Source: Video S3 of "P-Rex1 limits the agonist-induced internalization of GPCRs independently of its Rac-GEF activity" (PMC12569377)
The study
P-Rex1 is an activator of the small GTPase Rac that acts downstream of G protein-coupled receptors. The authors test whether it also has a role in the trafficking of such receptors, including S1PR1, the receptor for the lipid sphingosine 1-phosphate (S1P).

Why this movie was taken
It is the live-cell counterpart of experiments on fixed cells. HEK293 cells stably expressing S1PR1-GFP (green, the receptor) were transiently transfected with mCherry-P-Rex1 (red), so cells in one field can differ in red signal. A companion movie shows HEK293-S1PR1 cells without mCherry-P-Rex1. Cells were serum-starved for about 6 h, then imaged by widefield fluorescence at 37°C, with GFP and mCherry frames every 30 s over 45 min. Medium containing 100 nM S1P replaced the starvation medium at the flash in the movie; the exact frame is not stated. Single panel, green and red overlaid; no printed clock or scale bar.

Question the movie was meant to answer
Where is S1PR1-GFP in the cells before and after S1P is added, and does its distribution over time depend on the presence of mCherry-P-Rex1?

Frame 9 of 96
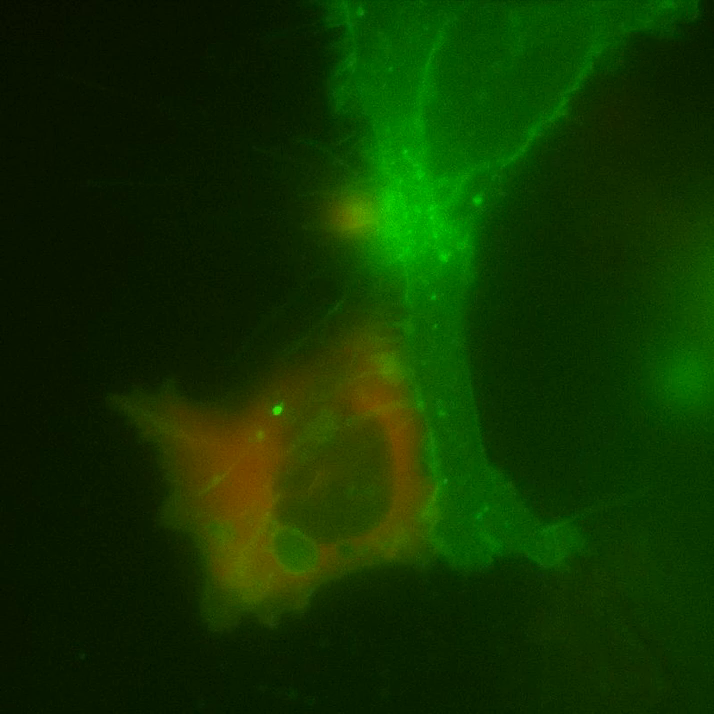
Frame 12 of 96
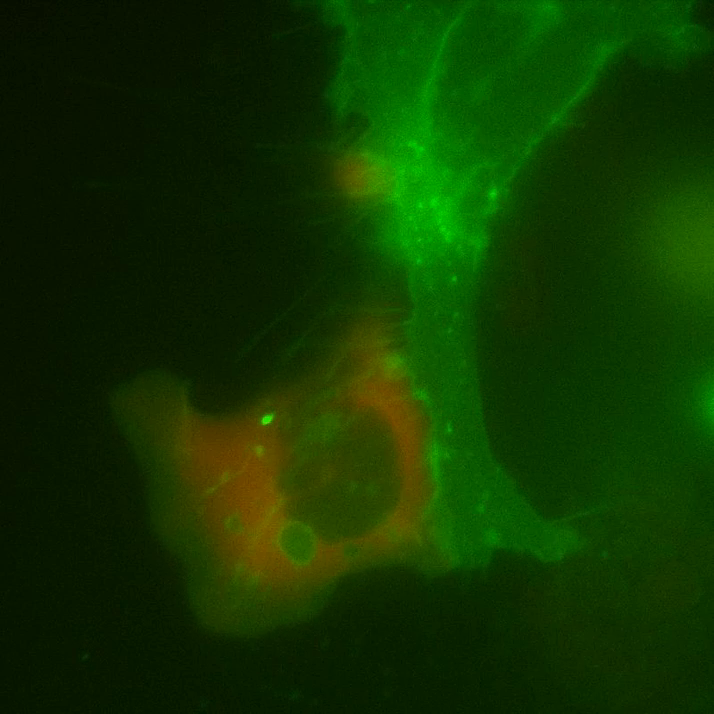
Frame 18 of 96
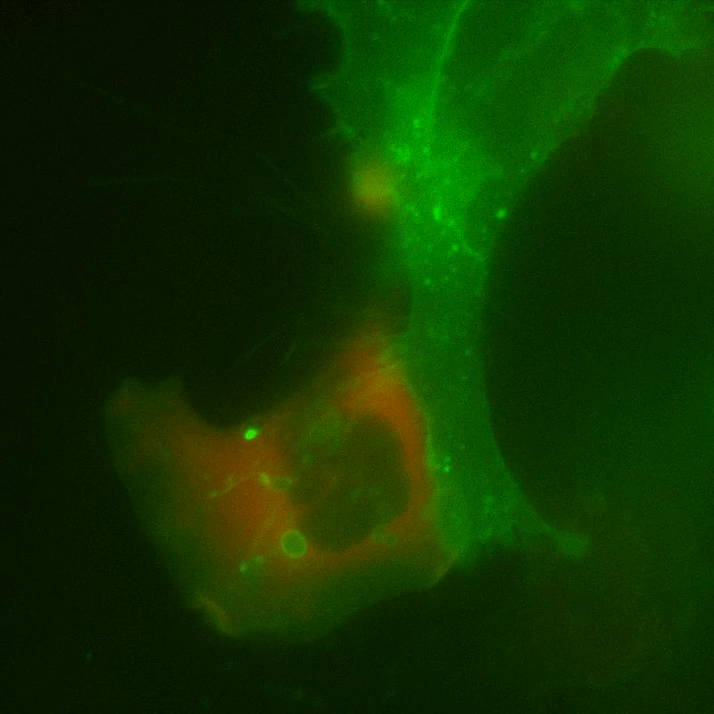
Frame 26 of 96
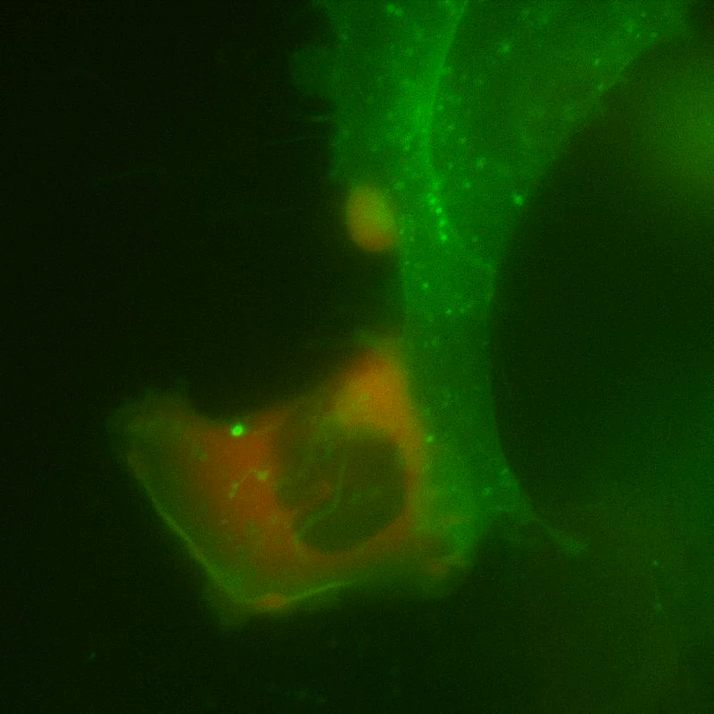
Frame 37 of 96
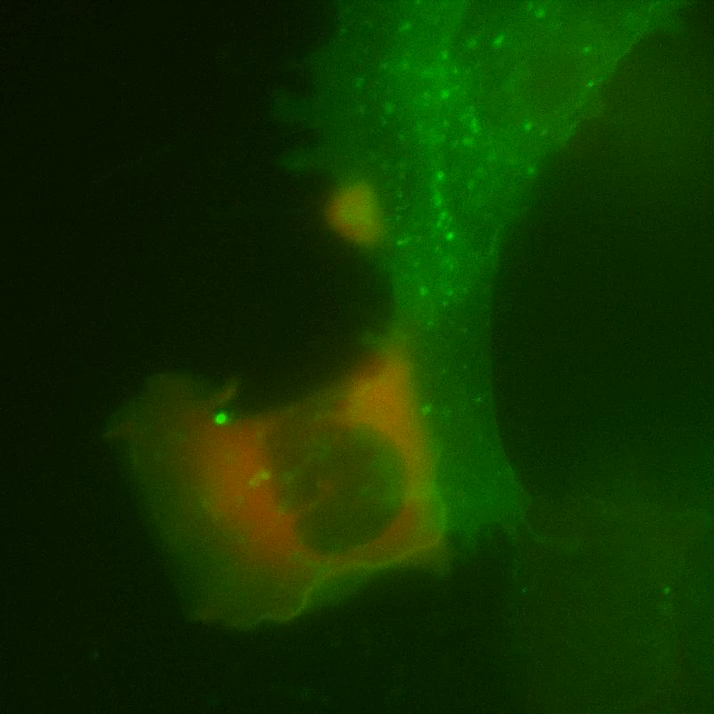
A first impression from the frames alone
A receptor-rimmed vacuole disappears as a long S1PR1 tubule extends across the nucleus. The vacuole shrinks through frames 9-22. At frame 22 the ring and a receptor-bearing thread beside it are visible together; by frame 25 the ring is gone and a long thread crosses the nuclear area, then curls and breaks up by about frames 28-30. A large compartment apparently losing its membrane through one long tubule could be a sorting or recycling route returning receptor to the surface. That would help explain why puncta do not accumulate here. Projection may link two separate structures.

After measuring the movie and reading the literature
Receptor-coated vacuole collapses into a long tubule
In one cell carrying extra P-Rex1, one fluid-filled vacuole coated with the S1P receptor shrinks over minutes, sprouts a long membrane tube across the nuclear area and disappears, much as macropinosomes are known to do; where the receptor goes afterwards cannot be seen.

What cannot be tested comes first. There is one such event, among three vacuoles followed in one P-Rex1-expressing cell. No fluid marker, endosome marker, z-stack or GEF-dead live control exists, so identity, membrane continuity, destination and dependence on P-Rex1 are inferred or open.

The event itself is real. By frames 2-4, before the flash at frame 5, a green-rimmed compartment lies against the ruffling lower edge. It rounds up, moves to the nucleus and is a dark hole in the mCherry-P-Rex1 cytosol. It is therefore a fluid-filled vacuole with S1PR1-GFP in its wall; I infer a macropinosome. Its area falls from 1546 px at frame 12 to 858 at frame 19 while integrated green stays at 26-32 thousand units and the rim brightens.

A thread, absent on that path to frame 21, appears faintly at frame 22 joined to the rim and is about 100 px long at frame 23. Ring signal falls from 27.3 to 15.1 thousand between frames 21 and 24 as the thread gains 8.4 thousand. At frame 25 only a bead is left. The first reader's timing needs correcting, because ring and thread coexist through 23-24.

A check weakened the bookkeeping. The same masks at 25 random places vary by 3-5 thousand in the sum. The thread beats all of them in frames 23-25 but not in 22 or 26. Transfer is thus likely, exact conservation unproven, and the apparent loss of about 10 thousand after frame 24 only suggestive. At most about a third of the receptor is seen in the thread.

Two other vacuoles in the cell shrink without a long tubule. Neither other movie shows the event in the frames sampled by eye, though mmc2 has many elongated green compartments without added P-Rex1.

The functional proposal is not supported. The vacuole precedes S1P, holds about 1% of cell green excess, and no delivery to the surface is visible. The paper explains missing puncta by blocked receptor phosphorylation, considers an effect on recycling unlikely, and finds unchanged total and resting surface receptor. Its Figures 1-3 and Supplemental Figures 1 and 3 do not show the event.

The nearest opened work describes tubules leaving macropinosomes for perinuclear endosomes in HEK cells as the vacuole surface falls; JIP4/Phafin2 tubules recycle to the surface. What is left as new is the cargo, S1PR1-GFP, in one event: a clear but ordinary example of a known process.

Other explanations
1. Chance overlap of a separate tubule and a vacuole that disappears by itself: about 14%. For: widefield, 30 s steps, one event, noise on the summed signal of 3-5 thousand, other threads nearby, 2 of 3 vacuoles without a long tubule. Against: the thread starts at the rim, is absent before frame 22, grows as the ring loses signal and keeps a bead at its base.
2. Nuclear groove or surface fold: about 4%. For: the nucleus has a cleft in red, and the lower part of the late thread runs near a lobe edge. Against: the red cleft persists and lies elsewhere, no red line under the thread, path empty to frame 21.
3. Focus change or bleaching: about 2%. Against: focus score (1.15 to 1.12) and mean green (50.9 to 50.3) are flat in frames 20-27, and the red hole closes with the ring.
If tubulation is accepted, the destination (perinuclear endosome, surface, small carriers, or fusion of the remnant with a late endosome) cannot be told. Tip brightness rises from 74 to 82 in frames 23-26, but the bright neighbour advances there.

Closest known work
Nearest, opened: PMC2576169 (passages). SNX5 in HEK cells: tubules extend and depart from new macropinosomes toward perinuclear endosomes while macropinosome surface falls. Same: HEK cells, vacuole, tubules, shrinkage. Differs: SNX5 and EGF receptor work, not S1PR1 or P-Rex1; remnant becomes Rab7-positive and goes to late endosomes/lysosomes.
PMC8325962 (opened, abstract and passages): JIP4/Phafin2 tubules on macropinosomes recycle membrane to the plasma membrane (VAMP3 in tubules). Same: the proposed function. Differs: cargo, cell line, markers.
Openings only, not opened: PMC9203271 (osmotic shrinkage lies upstream of vesicle sorting; fits the order seen); PMC9630563 (large vacuoles fragment into tubules); PMC8203412 (Rac1-induced ruffles give macropinosomes or long Rab10 tubules, the latter without typical macropinosomes).
Left as new: S1PR1-GFP as the visible cargo, in 1 event in 1 P-Rex1-expressing cell. Searches found no report of S1PR1 or P-Rex1 with this.

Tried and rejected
Exact conservation of receptor between ring and tubule, and a sudden loss of half of it: narrowed, since random placements give sum SDs of 3.1-5.5 thousand. Larger discs (30 and 40 px) around the base fall from frame 21-22 onward (30 px: 39.4 thousand at 21, 30.5 at 22, 27.8 at 23), partly because the tubule leaves the disc and surroundings change; they do not show conservation. Ring detector to compare frequency: finds the main vacuole (0.83-0.92 in frames 14-22 except none of it needed re-tuning; 0.64-0.71 in frames 11-13) but misses it before 11 and gives many other hits (46 P-Rex1 region, 60 elsewhere, 98 in mmc3), so no frequency claim. Tip brightness as delivery: confounded by the neighbour. Micrometre scale: none available for this movie.

